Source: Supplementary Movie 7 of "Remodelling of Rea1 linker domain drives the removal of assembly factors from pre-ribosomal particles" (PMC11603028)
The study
The authors study Rea1, a very large AAA+ protein related to the motor protein dynein, and ask how its long linker domain changes shape and whether this can produce mechanical force. One test is a microtubule gliding assay with purified proteins: the protein is anchored to a cover slide, fluorescent microtubules are added, and they are filmed by TIRF microscopy.

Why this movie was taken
It is the control run of that assay with a known motor instead of Rea1. A GFP-labelled human dynein 2 motor domain is held on the glass by anti-GFP antibodies. Microtubules are made from porcine tubulin, part of it labelled with the dye TMR, and stabilised with taxol; they are the bright filaments on the dark background. The dynein itself is not said to be imaged. The motility solution normally contains 3 mM Mg-ATP, presumably here too. There are no cells. Single panel, 46 frames, 512 x 512 pixels. The Rea1 assays used one frame per 15 s; timing and scale for this movie are not stated.

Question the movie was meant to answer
What do microtubules do over time on a surface coated with human dynein 2: stay in place, detach, or change position, and in what manner?

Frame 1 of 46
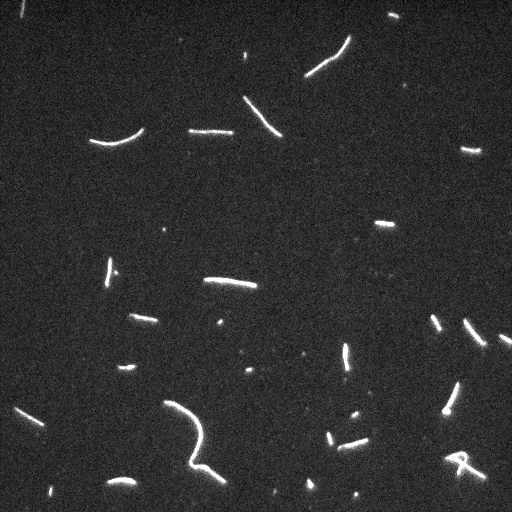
Human dynein 2, which in cells powers retrograde transport inside cilia, is here reduced to its motor domain and fixed to glass by GFP-bound antibodies. In dyneins generally, ATP binding to the AAA+ ring loosens the grip of the stalk tip on the microtubule and bends the linker. The stalk then rebinds, and the linker straightens in the power stroke. A free dynein would step toward the minus end. Anchored motors should instead push the microtubule along its own axis, plus end leading. Taxol suppresses growth and shrinkage, so sustained displacement at constant length would point to motor activity, the benchmark for Rea1.

At this moment, TMR-labelled microtubules of very different lengths lie along the surface within the shallow TIRF field, so they are probably held by dynein. They point in many directions, as expected if they landed at random, and nothing marks their polarity. Most are nearly straight, as befits such stiff polymers, but one long filament is S-shaped with a tight bend, and another structure looks looped or made of crossing filaments. Such bends suggest restraint at several points, perhaps by motors pushing against a stuck segment, though landing or flow could also cause them. One frame cannot show whether anything is gliding.

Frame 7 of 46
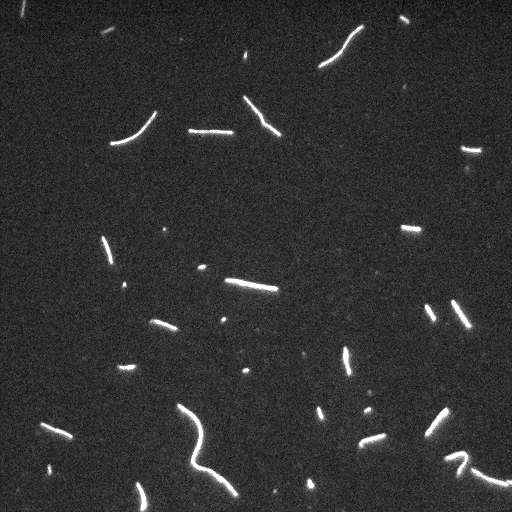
The anchored dynein 2 is working as a motor, sliding many microtubules lengthwise at roughly constant length. Neighbours travel in different and even opposing directions, which fits motors reading each filament's own polarity and argues against flow or stage drift. The leading end is presumably the plus end, though it is unmarked. Several short and long filaments cover similar distances, so length does not obviously set speed here, but a few barely creep.

The S-shaped microtubule follows its own curved track while its sharp bend stays nearly in place and opens slightly, so it is not clamped by a stuck segment as I suggested. Motors along the track probably steer the tip and hold the curve. The looped structure is now resolved as two filaments: one slides away, leaving a hooked one behind.

Some microtubules stay put, probably held by inactive motors or nonspecific adhesion. Another develops a kink while its ends hardly move, consistent with motors pushing against a pinned end. Two short microtubules also appear, probably landing from solution.

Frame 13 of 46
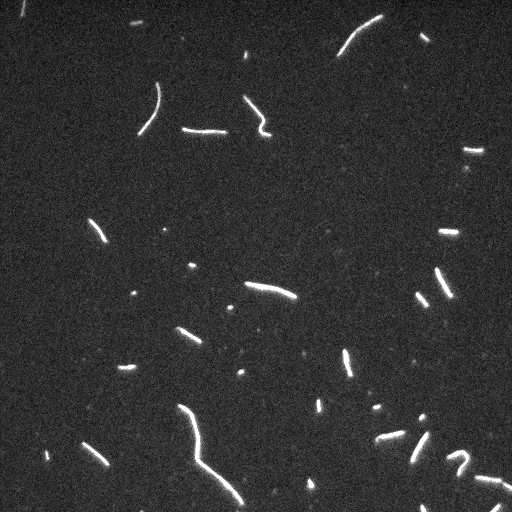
Dynein 2 keeps sliding microtubules lengthwise, and two partly held filaments now show the motors generating force. The kinked microtubule keeps its front segment and tip in place while its rear end advances, so it buckles into a deepening S: motors are probably compressing it against a stuck front. The long S-shaped filament does the opposite. Its rear end, which was still sliding until about frame 6, has now stopped while its front advances, drawing out the bend at constant length, so the surface has probably caught the rear in passing. Neither filament breaks or is released.

Speeds differ more than I noted. Two parallel neighbours move the same way, yet the longer covers about twice the distance, and a short filament elsewhere outruns a longer one. Local motor activity and drag from inactive heads probably matter more than length. Freely gliding tips curve onto new headings, consistent with a flexing tip caught by the next motors. Beyond the hooked filament, which stays stuck, two microtubules appear to pass in opposite directions. A short one, probably newly landed, creeps slowly.

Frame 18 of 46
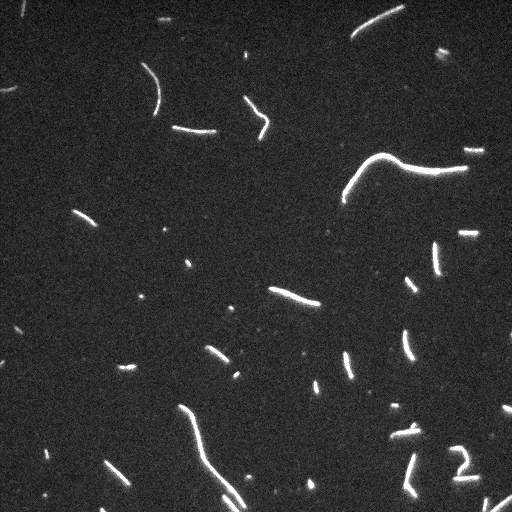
Dynein 2 is capturing microtubules from solution and setting them moving at once. A medium-length filament appears and by the next frame is already gliding along its axis, so enough anchored heads were bound to drive it. In the current frame a far longer, arched microtubule settles in open space; taxol-stabilised polymer could not grow that much in one interval. Its far end comes down where a faint spot had sat and slowly brightened since frame 6, and a haze hung over its future track in the last two frames. One end was therefore probably tethered while the rest swayed in solution. A thicker stretch hints that it is two overlapping filaments.

The kinked microtubule's front tip is still pinned. Its rear has slid out of its own hook, and the slack has gathered as one bulge beside the stuck segment, so motors are still compressing it. The long S-shaped filament is drawn straighter between its fixed rear and its front, which now barely advances, probably because little slack remains.

Two microtubules gliding in roughly opposing directions now meet end to end, and another reaches the still-stuck hooked filament. A faint blur lies beside one short glider whose own body stays sharp, probably a second microtubule touching down.

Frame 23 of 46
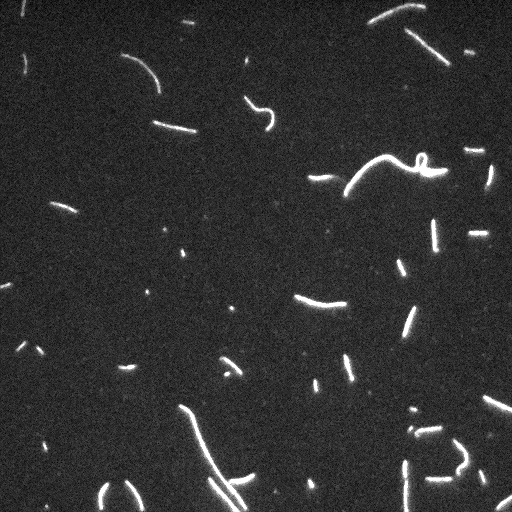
Dynein 2 is drawing newly landed microtubules onto the surface while still buckling others. Left of the long landed filament, a bright speck lengthens over successive frames with a faint trailing tail. Taxol makes fast growth unlikely, so successive heads are probably binding along it and pulling it into the TIRF field. Another, first seen as the blur beside the short glider, comes fully down near the top and glides away at once.

The long landed filament does not simply glide. A bump rises along it, faint at first as if off the glass, and becomes a tight loop as the far end draws in considerably and the near end slightly. Motors reading one polarity would not push both ends inward, so it may be two overlapping, oppositely directed microtubules, or one end may be reeled in passively.

The pinned filament's S deepens further without release. The hooked one opens at its free end while its other end stays held. The two that met end to end appear to have slid past each other, so contact did not stop them.

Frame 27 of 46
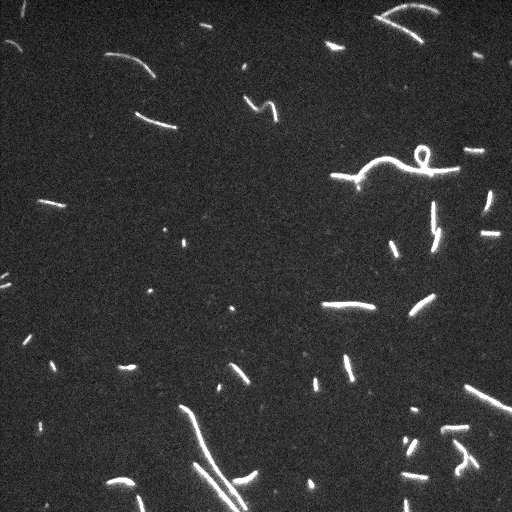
Dynein 2 is now driving two parts of the long looped complex in different ways. Its far end, which had been drawing in, gives way to a tip that advances steadily outward, while its near end follows along the almost fixed arch. The stretch just behind this tip becomes thinner as the tip moves out. So the outgoing tip probably belongs to one microtubule, while the rear of a second, which had lain along it, is drawn toward the loop. That fits two overlapping, oppositely directed filaments better than one, though their overlap at the loop's base still hides the junction. The loop opens from narrow to round, probably as bending stiffness relaxes its tight curvature. The newcomer beside it roughly doubles its speed and runs into the near end, consistent with more heads binding as it settles; that end dims, perhaps lifting off.

The pinned microtubule's front remains held, but its rear hook straightens and the S sharpens into a zigzag. The faint middle suggests compression is buckling it away from the glass, though breakage is possible.

The long S-shaped filament is stalled while its parallel neighbour slides past, so the block is local. New microtubules still land, including a compact, apparently bent one near the top.

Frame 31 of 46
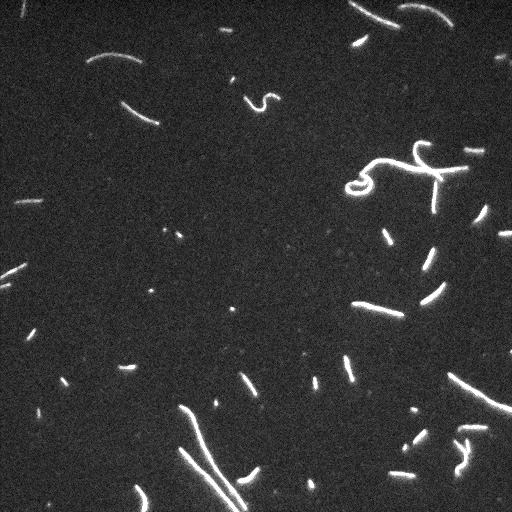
Dynein 2 is now coiling one part of the long complex and pulling another part open. At its near end, the newcomer's visible tail shortens as a hook forms, closes into a ring and becomes a flattened coil. The motors are probably driving an advancing tip round a tight curve beside the obstructing filament. The coil holds more polymer than the tail loses, so it probably also includes overlapped or lifted segments settling back.

The loop gains a free end, then unrolls into a hook as the far end creeps outward, while another tip emerges beyond the base. The free end is probably the rear that had been drawn in along the far stretch and has now travelled into the loop. At least two microtubules are therefore here, and the thick stretch present since landing favours overlap from the start over breakage at the loop.

The pinned filament's middle is bright again, so it had lifted, not broken; its front stays held as its rear swings round and the zigzag relaxes into a smooth S. Near the top, two microtubules joined at an apex glide apart in opposite directions, so their contact was no lasting link.

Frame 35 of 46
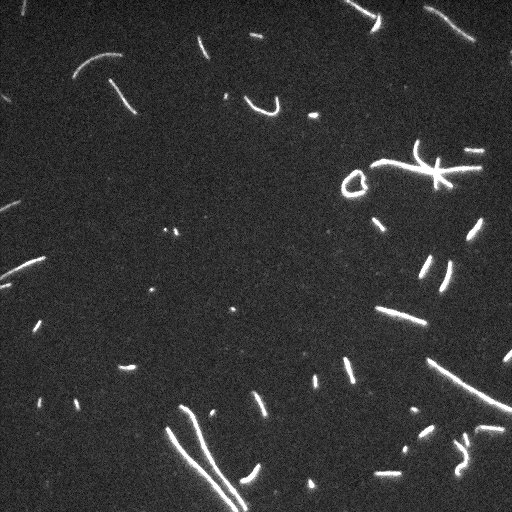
Dynein 2 is now pulling the long complex apart into separate filaments, each following its own track. The coil leaves the long microtubule, whose near end withdraws as its far end advances. The coil's rear end follows the same tight curve until a rounder ring closes, so its front is probably being driven toward its own tail. That favours an independent newcomer over my idea that the coil contained part of the long complex.

The hook and the tip beyond the base are probably one microtubule: the curled rear draws in while that tip advances. I described this as simple unrolling, but it is mostly gliding. A short filament crosses the junction at constant length, so crowding need not block motors.

The pinned filament flips from S to U between two frames and then holds; its rear heads probably let go, releasing stored bending energy before rebinding, while its held end stays fixed. The long S-shaped filament remains stalled, and two newcomers land.

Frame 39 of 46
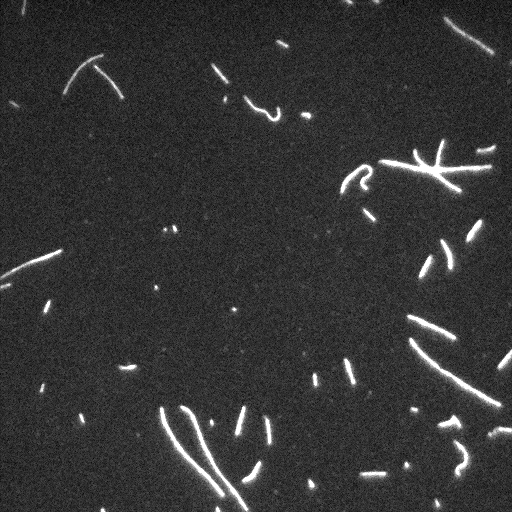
Dynein 2 is now opening the ring from behind: the microtubule's rear end keeps travelling round the same tight curve and leaves the closure point. Its other tip barely moves, and the bend beside it deepens into a wiggle. I suggested the front was being driven toward its own tail, but it is more likely stalled while rear motors push polymer against it.

The pinned filament repeats this cycle. Its front stays fixed, the rear arm of the U draws in and a new kink gathers gradually, so the motors are reloading it after the sudden flip.

In the old complex, the long microtubule keeps sliding, the curled rear draws in as its opposite tip advances, and the short filament glides out at constant length, all supporting separate filaments. Elsewhere a new microtubule lands and glides at once, and two neighbours pass in opposite directions. The long S-shaped filament remains stalled as its parallel neighbour glides on.

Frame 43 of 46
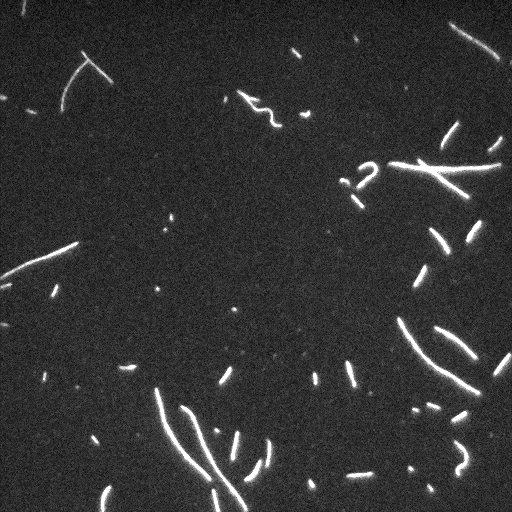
Dynein 2 has now freed the stalled tip of the ring's former microtubule, which had been under compression. That filament keeps drawing its rear round the bend while its tip holds a tight wiggle, and the wiggle partly straightens as a short glider reaches it. By the next frame the front section ends early and a small curved piece lies to one side, away from where the tip had been stuck. The stored bending energy has probably flung the tip aside. The lattice could have snapped at its sharpest curve, but a lifted segment is more likely: dim signal bridges the gap, and the two visible parts together fall about 14% short of the earlier signal, as if the stretch between them had left the TIRF field. In other work, taxol-stabilised microtubules are also protected from damage by walking kinesin-1 (PMC10022682); whether this holds for dynein 2 is not shown here.

The pinned filament's rear arm swings out of the U and a tighter zigzag forms behind its fixed front, so compression continues. Another microtubule glides onto that front and along it, its tip now emerging as a branch, so the obstacle does not stop it.

The short filament fully leaves the old complex, confirming it was separate. Two overlapping microtubules at lower right slide apart, another lands, and the long S-shaped filament remains stalled.

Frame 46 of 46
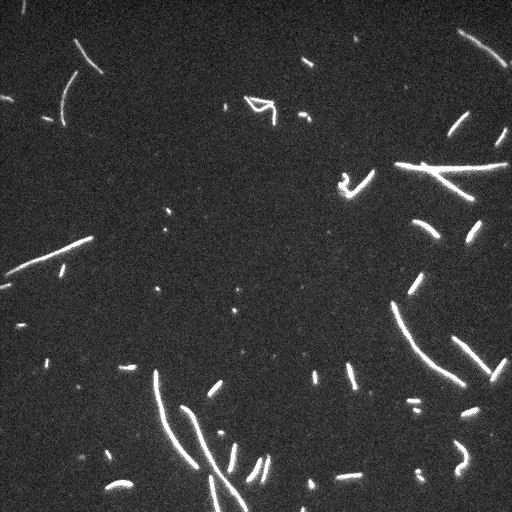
Human dynein 2 keeps sliding microtubules along their own axes to the end of the movie, so the anchored motors are still active. In the upper left, two crossing microtubules glide fully apart. On the right, the long curved filament and its shorter neighbour pass in opposite directions, again ruling out bulk flow. Leading tips swing onto new headings and the rest follows, most strikingly at lower left, probably as successive motors capture a flexing tip.

The suspected break now looks unlikely. In the next frame the curved piece reaches back to the front of the ring's former microtubule, part of the missing signal returns, and the two form one folded V, as expected if a lifted segment has settled again. The rear then draws out of the hook and the front crowds against the short glider. That overlap hides the join, so a break is not excluded.

The pinned filament's rear shortens into a sharper zigzag while the microtubule crossing its front glides farther. The long S-shaped filament stays stalled as its neighbour moves on, so resistance remains local.

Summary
Human dynein 2 motor domains, held on glass by their GFP tags, slid taxol-stabilised microtubules lengthwise throughout the movie. In dyneins generally, ATP-driven cycles of stalk release, linker bending, rebinding and power stroke produce such movement, with the plus end leading; neither the cycle nor polarity is visible here.

Gliding was clear by frame 7, in different and opposing directions. Motors also captured microtubules from solution: one was gliding a frame after appearing, and a very long one landed at frame 18, its far end probably tethered since about frame 6.

Where a filament was held, the motors' push became bending. The front-pinned filament near the top buckled from about frame 3, lifted partly off the glass near frame 27, flipped shape between frames 32 and 33 and kept buckling. The long S-shaped filament slid until its rear was caught near frame 6, was drawn straighter, then stalled from about frame 18 to the end. The long complex, probably two overlapping filaments from its landing, looped (frames 20–28), then resolved into separate filaments (frames 29–46). Frame times and scale are not given, so I cannot state true speeds; many free gliders covered about 2–6 image pixels per frame.

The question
Most microtubules change position by gliding along their own axes at roughly constant length, with leading tips that often bend onto new headings. The movie answers this clearly. Frames 1 to 7 first show it, and frames 18, 27, 39 and 46 show it continuing. Passing in opposite directions (frames 13, 39 and 46) rules out flow or stage drift.

A minority stay in place (the hooked filament at lower right ends still held) or buckle against a pinned end. Brief lifting is likely, but I saw no clear permanent detachment. Plus-end-leading polarity, ATP dependence and speed remain untested, because the movie has no end marker, no-ATP or no-motor comparison, or stated timing.

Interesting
The pinned filament repeatedly buckles, and its sudden S-to-U flip (frames 32–33) suggests that bound motors store bending energy until some let go. Buckling is certain; the release mechanism is a guess. Faster imaging at several motor densities, with shape-based force estimates, would test it.

The ring's former microtubule appeared to come apart at its sharpest bend at frame 43, but the gap held dim signal and closed at frame 44, so a segment briefly lifted off the glass is more likely than a break. I cannot exclude a break, because overlap then hides the join. Adding wide-field illumination or a dual-colour segmented microtubule would separate the two.

Speed varies between neighbours without tracking length clearly (frame 13), and the S-shaped filament stalls while its parallel neighbour glides past (frames 27–46). The variation is clear. Its cause, probably inactive heads or other local adhesion, is not. Mapping single GFP motors under the filaments, or removing inactive heads by microtubule affinity purification, would test this.

